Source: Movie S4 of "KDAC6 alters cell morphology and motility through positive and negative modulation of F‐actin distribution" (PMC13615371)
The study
The authors use human HT1080 fibrosarcoma cells to ask what each of the two catalytic domains (CD1, CD2) of lysine deacetylase 6 (KDAC6/HDAC6) does in cell shape, movement and F-actin organisation. They compare wild-type cells, a knockout, and lines with one domain inactivated by a point mutation at the endogenous gene.

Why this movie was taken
It is the live example for the 6CD2m line (KDAC6 H611A, CD2 inactive); matching movies show the other lines. Left panel: phase contrast, all cells. Right panel: the same field in green fluorescence, shown in grey; Lifeact-EGFP binds F-actin. The plasmid was transiently transfected, so only some cells are labelled. Incucyte live imaging on a multiwell plate, 20X, one frame every 5 min; the printed clock runs 0:00 to 4:00 (h:min), 49 frames. Scale bar 50 µm. In the related figure fluorescence intensities were scaled individually, so brightness may not reflect relative amount.

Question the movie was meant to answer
How do these cells look and move over time, and where is F-actin in them as they do so?

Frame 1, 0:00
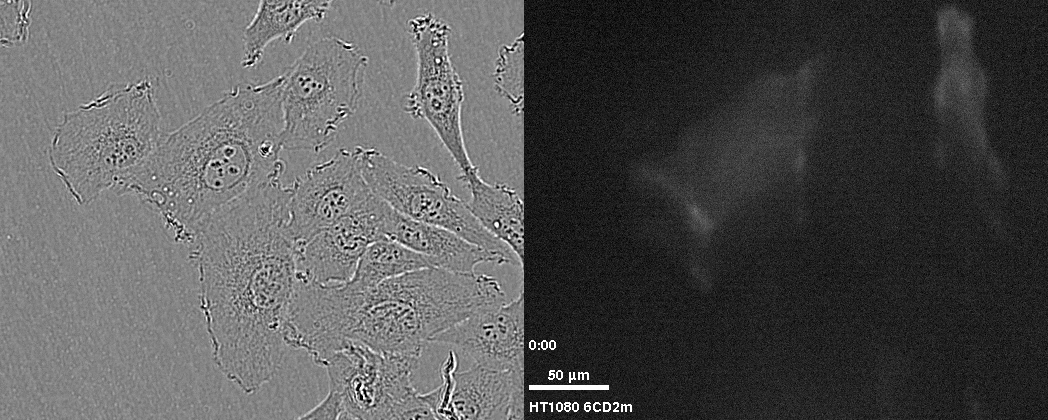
HT1080 fibrosarcoma cells crawl by polymerising actin at a leading edge, anchoring it through adhesions and pulling the rear in with actomyosin. KDAC6 is a mainly cytoplasmic deacetylase. In other work its substrates include α-tubulin, whose deacetylation is attributed mostly to CD2, and cortactin, which binds F-actin better when deacetylated. Purified KDAC6 carrying this same H611A change could not deacetylate cortactin in vitro, although cell studies have implicated both domains (PMC13278358). H611A silences CD2 while leaving CD1 in place, so the movie asks how cells spread, move and arrange F-actin without CD2 activity.

At the start, most cells are well spread and form a loose, contacting group bordering bare substrate. Their outlines are irregular, with ruffled or ragged phase-dense margins, and shapes vary from broad and flat to spindle-like. Lifeact clearly reports on two cells. The large flat cell, with a big nucleus and prominent nucleoli, has its strongest F-actin along the free margin between two neighbours, probably a cortical bundle or ruffle. The elongated cell has a broad end and a long tapering process reaching a neighbour, which suggests a front and a tail, but one frame cannot establish direction. This fluorescence frame is out of focus, so the hazy body signal and the lack of fine fibres say little about the actin itself.

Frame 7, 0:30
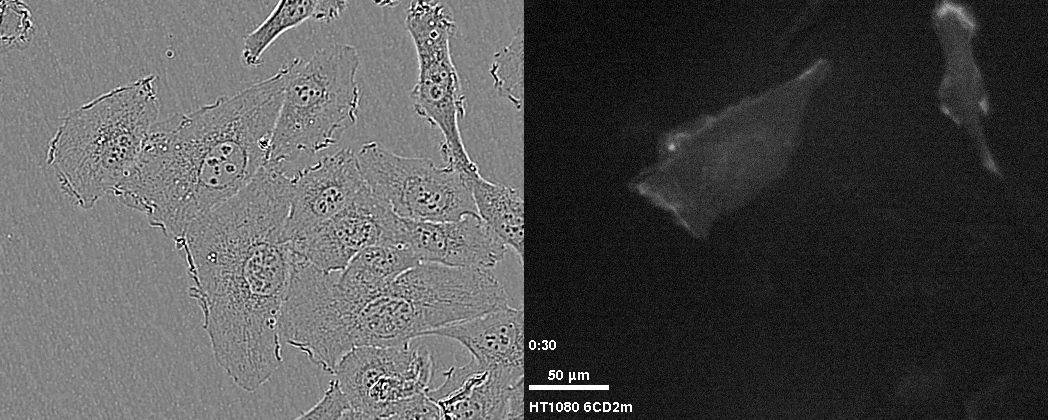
The large CD2-inactive cell keeps remodelling its edge actin while hardly changing position, whereas the elongated cell already creeps forward. In the large cell, Lifeact resolves to a narrow F-actin band along the free margin between its neighbours. The band persists but becomes thinner and patchier, and the margin barely advances. On the opposite free side, F-actin patches form and shift over minutes: a ruffle gathers mid-edge by 0:20, then a small rounded protrusion with a bright spot appears close to the smaller neighbour by 0:30, while the pointed far corner keeps its own F-actin streak. This is probably local Arp2/3- and Rac-driven polymerisation followed by collapse, without one dominant front.

The elongated cell is more polarised. Its broad end keeps an F-actin-rich cap that moves ahead by roughly 10 µm, and its nucleus follows by nearly as much. F-actin patches appear on one flank and then the other within 5–10 minutes, while its tail stays on the neighbour, consistent with a front and an anchored rear.

Body signal is fainter than the edges in both cells. One line alone cannot attribute any of this to CD2 loss.

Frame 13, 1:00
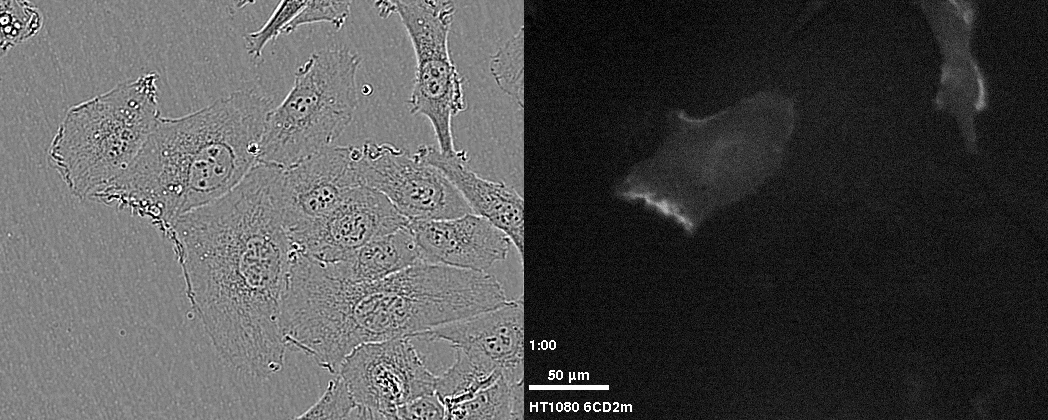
The large CD2-inactive cell has shifted from scattered edge activity to a front-rear arrangement. Its pointed far corner, drawn out along the neighbour at its back, pulls in quickly between 0:30 and 0:40, then blunts, retracting roughly 30 µm in all. The adjoining free side is briefly lined by a nearly continuous F-actin band at 0:35, which shortens to a concave arc, probably cortex under actomyosin tension between anchor points. Meanwhile the margin between the smaller neighbour and the large one builds a thicker, ragged F-actin band, strongest by 1:00, and advances modestly as the nucleus shifts about 7 µm the same way. Its uneven outline and the bubbly phase texture there favour active ruffling over a static bundle; the bubbles could be macropinosomes or small blebs. Rear release may have freed this front to advance.

The elongated cell moves ahead until its broad end leaves the field. Its tail shortens, and F-actin builds on one flank at 0:55 and on the other at 1:00, so side ruffles still come and go while translocation supports the front-and-tail reading.

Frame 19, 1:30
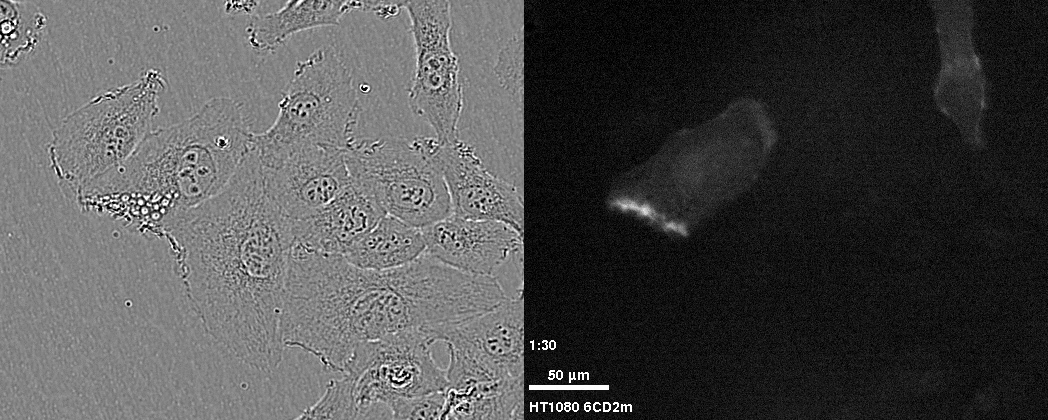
The large CD2-inactive cell now puts its strongest edge actin into ruffling rather than rapid advance, and is probably drinking in medium by macropinocytosis. Its F-actin band flickers every few minutes: a ring-like structure appears at one corner at 1:10, that corner thickens by 1:15, and the band is broad by 1:25 before breaking into patches. Meanwhile round, phase-lucent vesicles multiply behind it, from a few at 1:00 to a packed cluster of bodies several µm wide. Their position inside the margin favours macropinosomes over blebs, although swollen endosomes would need a fluid tracer to exclude.

The front gains only about 5 µm, while the opposite end draws in roughly 10 µm and the nucleus follows the front, so the cell shortens. The concave flank arc fades early as a weaker F-actin rim forms around that retracting end, probably contractile cortex.

The elongated cell's tail shortens slightly and its nucleus creeps forward about 6 µm. Its bright flank dims as a patch appears opposite at 1:15, then F-actin returns as a line along the first side by 1:25, so its sides keep taking turns.

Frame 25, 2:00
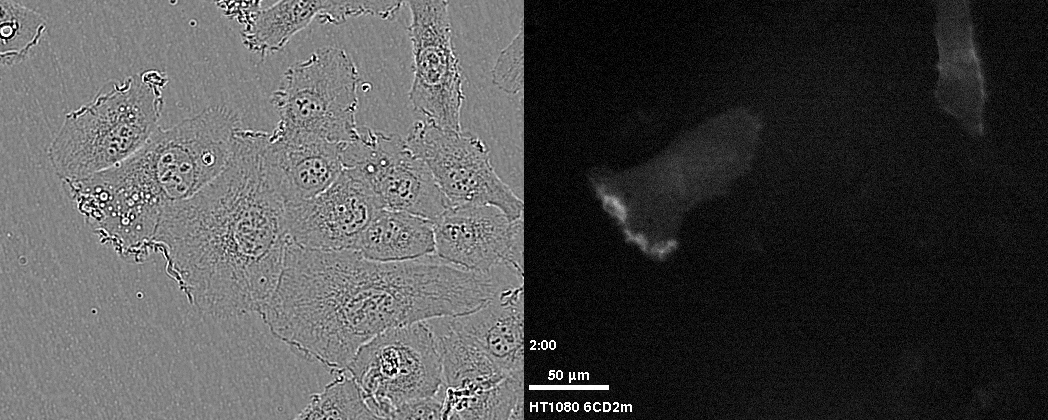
The large CD2-inactive cell now turns its ruffling into real advance. Its front moves roughly 10–20 µm onto bare substrate and widens along the smaller neighbour, while the body narrows behind it, giving a fan-and-tail shape. The nucleus follows by about 10 µm and the rear by only a few, so protrusion is probably leading. F-actin at the front splits into two corner patches at 1:40, rejoins as a thin, continuous band by 1:50, then breaks into loops by 2:00, consistent with repeated polymerisation and folding rather than a stable cable. The rear rim fades, leaving actin polarised to the front.

The packed vesicles thin out by 1:50 and spread toward the nucleus, with more again near the edge by 2:00. Such turnover strengthens the macropinosome reading: inward transport, fusion and shrinkage are likely, but uptake remains untested. The smaller, unlabelled neighbour also holds a group of lucent vesicles near its nucleus by 1:55–2:00, so Lifeact expression is not needed for them.

The elongated cell loses its narrow tail tip. A straight F-actin line persists along one flank, apart from a brief switch to the opposite side at 1:45, probably tensioned cortex; its nucleus barely moves.

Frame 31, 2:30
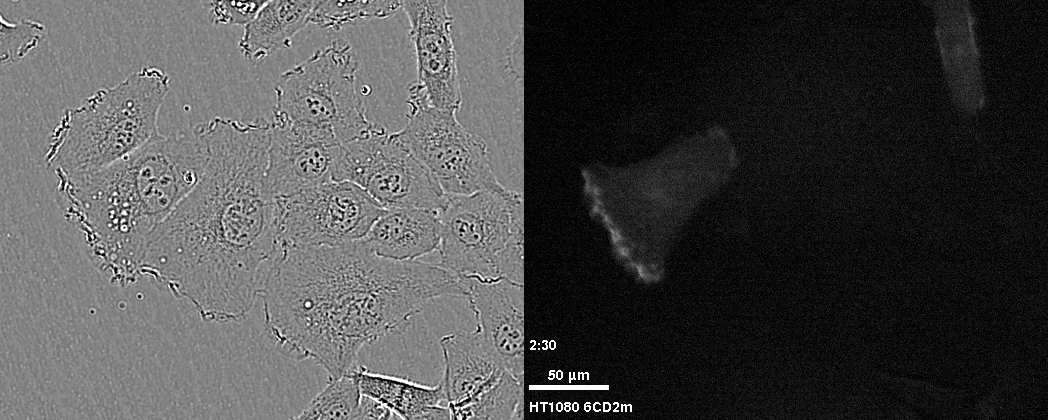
The large CD2-inactive cell is now translocating as a whole, with protrusion and rear retraction coupled. Its front spreads to about 80 µm, mostly because the lower corner advances roughly 15 µm while the upper one barely moves. The rear draws in by 15–20 µm, and the nucleus follows by 10–15 µm. F-actin runs along nearly the entire leading edge but keeps breaking and rejoining, as expected of ruffles. A thin F-actin rim reappears at the rear from about 2:15, probably contractile cortex.

The vesicles cluster behind the edge again at 2:05, then form a looser group farther inward, consistent with continuing uptake and inward transport.

The large unlabelled neighbour spreads its ruffled margin some 20 µm into the vacated space, staying against the retreating rear. Its nucleus moves about 10 µm the same way, continuing travel it has shown since the start, so the two cells may simply be migrating together; release at the rear or a push from the neighbour could each contribute.

The elongated cell's tail retracts about 15 µm, fastest late, with a brief F-actin spot at one corner around 2:20–2:25; its nucleus now follows by about 10 µm. An unlabelled cell at the group's lower edge pulls away from its neighbour by 2:15 and contracts abruptly into a taut span by 2:25, widening a gap beside it.

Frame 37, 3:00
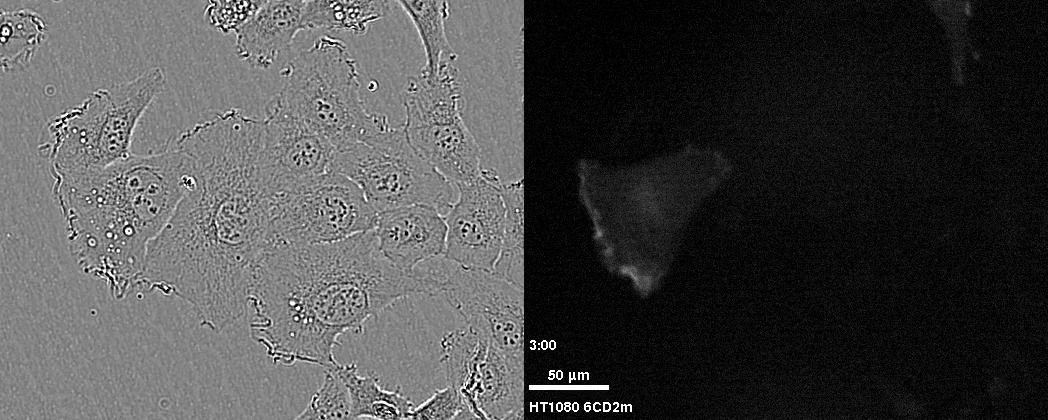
The large CD2-inactive cell slows but keeps its polarity: its lower front corner gains roughly 10 µm, the upper one barely moves, and the rear narrows. Its edge F-actin alternates between states, gathering at the upper corner by 2:40, forming smoother bands set slightly behind a faint outer rim at 2:45, then fragmenting and concentrating at the lower corner. That inward offset fits ruffles folding back over a thin lamellipodium.

Vesicles pack behind this edge around 2:40–2:45, then scatter inward. A second big unlabelled cell, beyond the large neighbour at the lower side of the group, gains similar vesicles behind its own ruffling margin, later nearer its nucleus, as cells at the edge of view do too. The process therefore recurs in cells without visible Lifeact, and macropinocytosis becomes more plausible.

The elongated cell now migrates fast: its nucleus moves over 20 µm and leaves the field by 3:00, drawing the body into a thin tail. Adhesion at the rear probably lags behind forward pull. The neighbour beneath extends about 20 µm after it. The contracted cell's taut span slackens late, with ruffles beside it.

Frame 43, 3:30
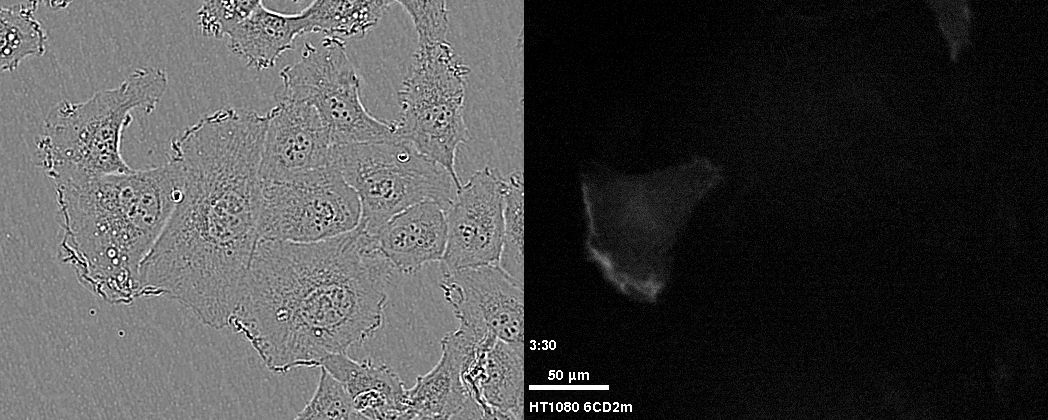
The large CD2-inactive cell is steering by moving its actin assembly along its front. F-actin thins at mid-edge by 3:10, leaving separate upper and lower ruffles. The lower zone loops and folds through 3:25, then merges into a thick band along a broadened lower corner. That side gains 5–10 µm while the upper corner dims and slips back slightly. The nucleus follows by several µm and the rear draws in about 5 µm. Vesicles still collect behind the active corner.

The big unlabelled cell below loses its long trailing extension, which recoils about 20–30 µm around 3:20–3:25 and leaves a ruffled end. Adhesions probably gave way after strain built up, since its front had already advanced about 10 µm. Its vesicles dwindle to a few, consistent with turnover.

The elongated cell's tail withdraws roughly 10–15 µm. The neighbour beneath follows, its nucleus moving about 15 µm while its rear stretches into a thin tail. In these CD2-inactive cells, rear detachment appears slow and episodic, but only comparison with wild type could link that to CD2.

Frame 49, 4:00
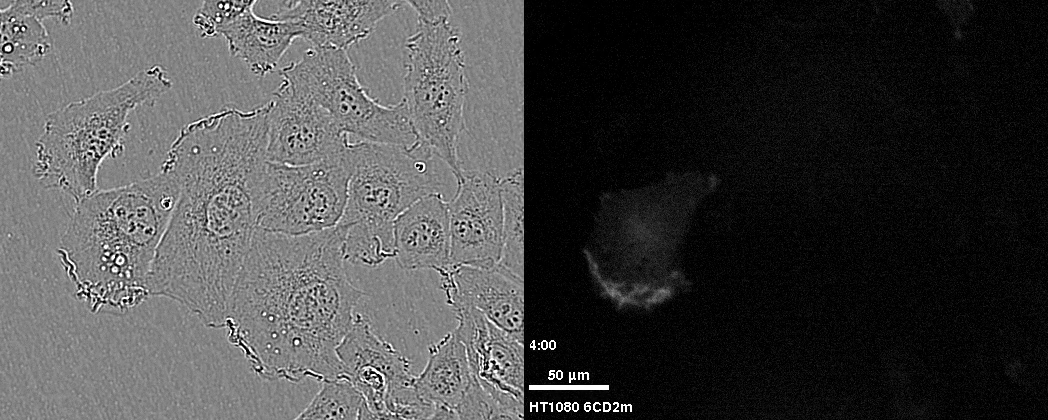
The large CD2-inactive cell completes its turn by dropping one side of its front. F-actin drains from the upper front while a mid-edge ruffle swells and folds into loops at 3:35–3:40. Assembly then moves along the margin, peaking at the lower corner at 3:55 and ending as a looped crescent around it. The deactivated upper corner pulls in roughly 15–20 µm, and contact with the smaller neighbour, which is itself moving away, narrows to a thin strand. The lower edge gains only about 5 µm, but nucleus and rear follow by several µm. Vesicles pack behind the active ruffles by 3:50, and larger ones then lie nearer the nucleus, consistent with macropinosomes moving inward and fusing.

The second big unlabelled cell advances its ruffled front, regains vesicles and withdraws its opposite margin by about 15 µm. Two neighbours extend ruffled protrusions into the space; lost contact may have allowed this, but the cells' own migration could also explain it.

The elongated cell's tail withdraws another 15 µm or so. Over four hours, F-actin mainly marked shifting ruffles; any CD2 role still needs the matching lines.

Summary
HT1080 cells crawl by assembling actin at a front, adhering, and pulling the rear in. At 0:00 these CD2-inactive cells form a loose group bordering bare substrate. The large Lifeact-expressing cell starts with scattered edge activity, then retracts a far corner (0:30–0:40) and builds an F-actin-rich ruffling front between two neighbours by 1:00. Vesicles collect behind that front by 1:30. It advances as a fan with a narrowing rear by 2:00, and nucleus and rear follow through 2:30. From 3:00 it turns: the lower front stays active while the upper front loses F-actin and retracts by 4:00. Its nucleus travels roughly 60–65 µm overall, about 16 µm per hour.

The elongated cell keeps a front and tail. Its nucleus creeps about 20 µm over the first two hours, then speeds up and leaves view by 3:00, its tail lagging. Unlabelled neighbours also ruffle, shed rear attachments and travel: the nuclei of the two biggest each move about 50 µm, largely in contact with the group.

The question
The movie answers this largely for its few cells. They are mostly broad and flat, some drawn out, with ruffled free margins; they move slowly, with pauses and turns, as front advance and rear retraction fall in and out of step. In the large cell, F-actin concentrates in changing leading-edge ruffles (1:00, 2:00, 3:00, 4:00), with weaker, transient rims at the retracting rear. The elongated cell has an F-actin-rich cap early and flank patches or lines that switch sides (0:05–1:45).

In the matching movies at the same printed scale, tracked labelled wild-type, knockout and CD1-inactive cells are far smaller (about 650–1,200 µm² against about 4,900 µm² for this large cell) and field neighbours are more scattered. Those cells also gather F-actin at ruffled ends. Their centres mostly move faster, about 40–45 µm per hour over half-hour steps against about 24 here, although one knockout cell matches it. The wild-type cell reverses direction, whereas this one keeps its course longer. So broad spreading and slow movement are candidate features of CD2 loss, but one field and one to two tracked cells per line cannot separate the mutation from cell density, clonal differences or choice of field.

Only two cells are clearly labelled here and one leaves view. Weak 20X signal cannot exclude fine stress fibres, folded ruffles look brighter partly because they are thicker, and fading signal prevents comparing brightness across hours.

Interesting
1. Round vesicles repeatedly gather behind active ruffles and later lie nearer the nucleus, including in several unlabelled cells (1:30–4:00). They are probably macropinosomes, which could feed these cells; I am moderately confident. Test with fluorescent dextran and EIPA, comparing all lines, since KDAC6 could affect both ruffling and microtubule transport.

2. The large cell steers when edge assembly shifts to one corner and the other collapses (3:10–4:00). Fronts may compete for Rac activity or actin; I am confident of the shift but not the cause. Test with a Rac biosensor and local photoactivation of Rac, and measure how long fronts persist in each line.

3. Neighbours protrude where another cell withdraws (2:05–2:30, 3:35–4:00), possibly because lost contact lifts inhibition of protrusion. Confidence is low: in the first case the neighbour's nucleus had been moving that way since 0:00, so shared migration or pushing explains it as well. Test by laser-severing contacts or removing one cell, then timing Rac activation and protrusion in the cells left behind.

